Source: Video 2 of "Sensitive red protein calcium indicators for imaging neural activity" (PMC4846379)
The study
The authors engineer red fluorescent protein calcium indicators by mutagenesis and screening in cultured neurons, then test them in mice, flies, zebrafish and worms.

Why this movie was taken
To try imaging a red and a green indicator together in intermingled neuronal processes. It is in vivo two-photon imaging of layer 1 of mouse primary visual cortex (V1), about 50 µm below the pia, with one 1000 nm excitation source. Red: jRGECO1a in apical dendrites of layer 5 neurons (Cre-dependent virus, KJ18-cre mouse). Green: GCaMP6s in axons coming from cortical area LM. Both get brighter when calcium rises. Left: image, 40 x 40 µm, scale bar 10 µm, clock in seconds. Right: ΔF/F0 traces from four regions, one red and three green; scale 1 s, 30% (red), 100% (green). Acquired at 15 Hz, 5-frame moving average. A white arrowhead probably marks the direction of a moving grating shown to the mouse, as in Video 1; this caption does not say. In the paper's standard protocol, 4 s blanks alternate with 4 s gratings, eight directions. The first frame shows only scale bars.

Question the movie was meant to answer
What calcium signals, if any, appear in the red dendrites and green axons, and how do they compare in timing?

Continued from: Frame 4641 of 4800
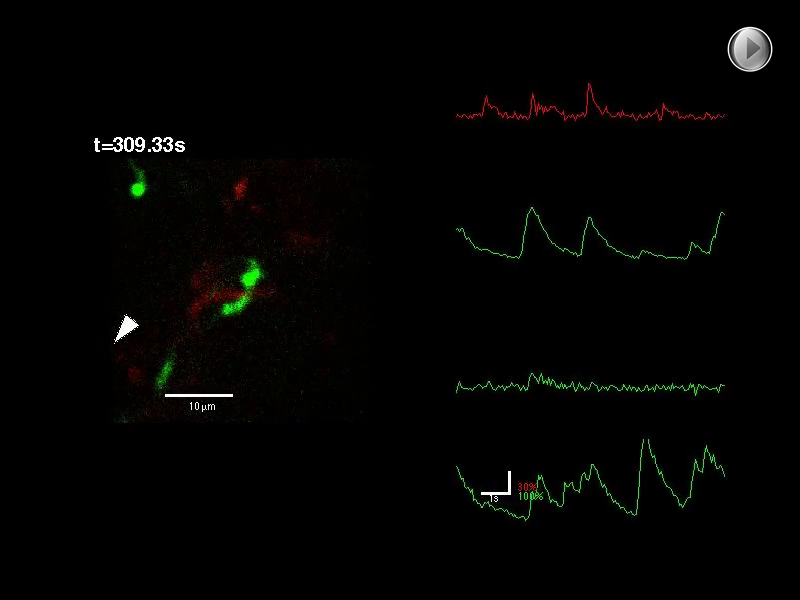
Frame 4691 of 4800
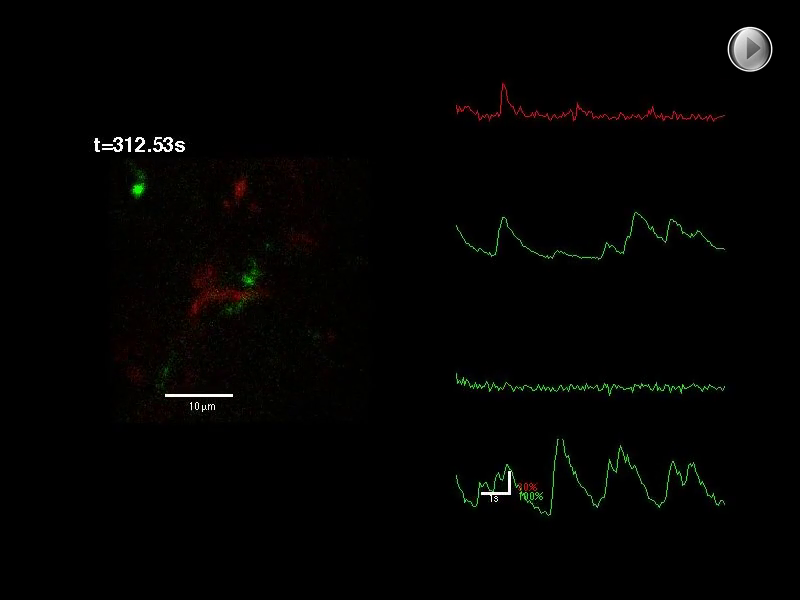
The first and third LM axons keep firing in partly matched bursts through the down-left grating, then their calcium falls. After its peak of nearly 200% near 309.2 s, the first axon adds a second rise of about 100% near 310.5 s and a small bump near 311.5 s. The third rises by about 200% alongside the second of these, then again near 311.3 s, so the two axons probably share input.

Both signals are already declining when the cue ends, between 312.00 and 312.53 s, so weakening drive or adaptation is likelier than stimulus removal. The first axon's bouton, patch and segment fade together, again like one axon. Its burst lies almost wholly within the cue, which modestly supports its tentative down-left preference; the third axon was already active beforehand.

The dendrite's jRGECO1a signal shows only a barely resolvable bump of about 10% near 309.8 s, between the axonal rises, and the second region stays flat. Two strongly active LM axons again fail to produce a clear dendritic transient.

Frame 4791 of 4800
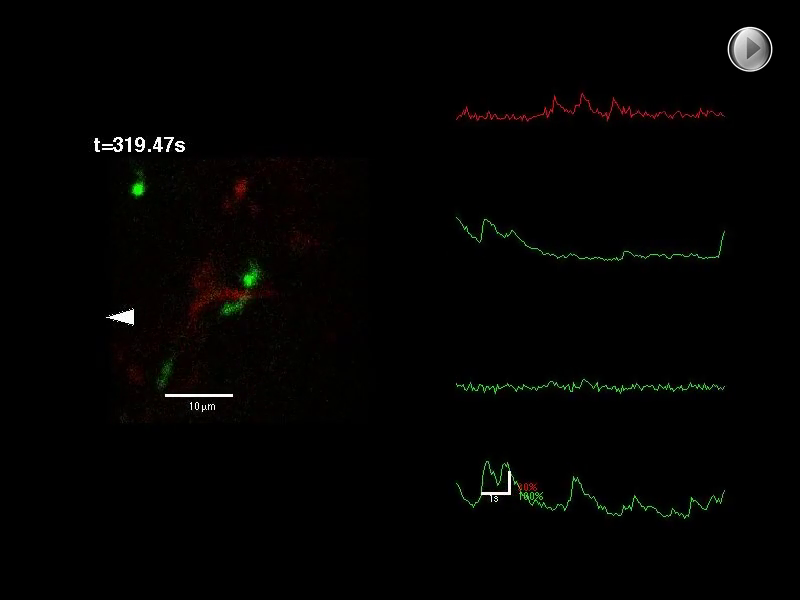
The layer 5 dendrite now fires in the blank between gratings, while the first LM axon recovers. Three jRGECO1a transients of about 25-30% occur near 313.1, 314.2 and 315.3 s, each clearing quickly. The third axon's rise of about 140% near 313.9 s overlaps only the second, so its activity is not needed for every dendritic event. The second region shows at most a slight bump then.

The dendrite falls silent once the leftward cue appears, between 315.73 and 317.33 s. Its earlier firing near 189-191 s was therefore not a dependable leftward response; internal state or other inputs probably contribute.

The first axon shows only a small bump near cue onset, then jumps by about 115% near 319.3 s, lighting its bouton, patch and segment together, again as one axon. The third rises modestly too, consistent with shared input. At over 3 s after expected onset, grating drive is uncertain. To the end, dendritic and axonal calcium are only loosely coupled in time.

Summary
In layer 1 of V1, LM axons and a layer 5 apical dendrite cross within micrometres but mostly carry separate calcium signals. Spikes probably open calcium channels in the boutons; back-propagating or local spikes, or synaptic input, could supply the dendrite's calcium.

The dendrite gave brief jRGECO1a transients, usually 20-50% and once about 85% (46 s), clearing within about a second. They came singly or in trains (139-146, 169-174.5, 205-208 s), and usually involved the visible branch as a whole rather than one spot. GCaMP6s in the first and third axonal regions climbed in steps to 200% or more, with the third at the top of the plot near 22, 47, 147, 233-235, 264-265, 277 and 306.5 s, probably because repeated spiking outpaced calcium clearance and indicator decay. The second region, where an axon passes over the dendrite's branch point, was mostly flat, with occasional surges of nearly 300% (197.5, 269 s).

Joint episodes (112, 146, 190-192, 302 s) alternated with private firing and near silence (125-131 s). Average activity in the dendrite and in the first and third axons differed little between gratings and blanks, so spontaneous or state-related drive probably contributes throughout.

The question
The movie answers this partly. It clearly shows calcium transients in both populations: brief in the dendrite, larger and longer in the axons, though the indicators' different affinities and kinetics contribute to that contrast. Dendritic onsets fell within 0.4 s of onsets in each axon about as often as chance predicts, so their timing is at most loosely related. Frame 741 shows a coincident dendritic and second-region rise near 46 s, and frame 3581 shows dendritic transients at the onset of third-axon surges. Frames 791, 851 and 4691 show strong axonal activity without a clear dendritic partner; frames 2651 and 4791 include dendritic events with little or no axonal rise. The averaging hides fine order, and the movie cannot show synaptic connection, causation or dependable tuning. The resting red signal also dims during the movie, probably by bleaching, so the smaller late dendritic transients need not mean less calcium.

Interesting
The first axon's bouton, patch and longer segment brighten almost identically throughout, and a linking strand and a thin extension beyond the bouton follow them. Spikes probably invade several swellings of one axon. I am confident; a structural marker or electron microscopy could trace it.

The axons share timing with each other more than with the dendrite: first-axon rises coincide with third-axon rises about twice as often as chance predicts (19 of 54, about 9 expected). LM axons may share drive that this dendrite does not follow. Even the axon crossing the branch point surged without a dendritic response (197.5 s). In other work, stimulating LM neurons that contact identified spines can evoke local dendritic calcium (PMC10244179), whereas layer 5 tuft signals are mostly widespread and coupled to the soma (PMC6974354). I am moderately confident of the loose coupling, but not its cause. Recording brain state, with pupil and running if the mouse was awake, would test shared drive; stimulating or silencing LM axons would test influence.

The dendrite is the best candidate for grating tuning: 14 of about 41 in-cue transients fell in upward cues, in four of five repeats, far above one in eight. The second axon rose in four of five upward cues, and the first was active in all five down-left cues, but these biases are not clearly beyond chance. My confidence is moderate for the dendrite and low for the axons: there were only five repeats, the fifth upward cue gave nothing, and all fired elsewhere. Many randomized repeats, including blanks, would settle it.

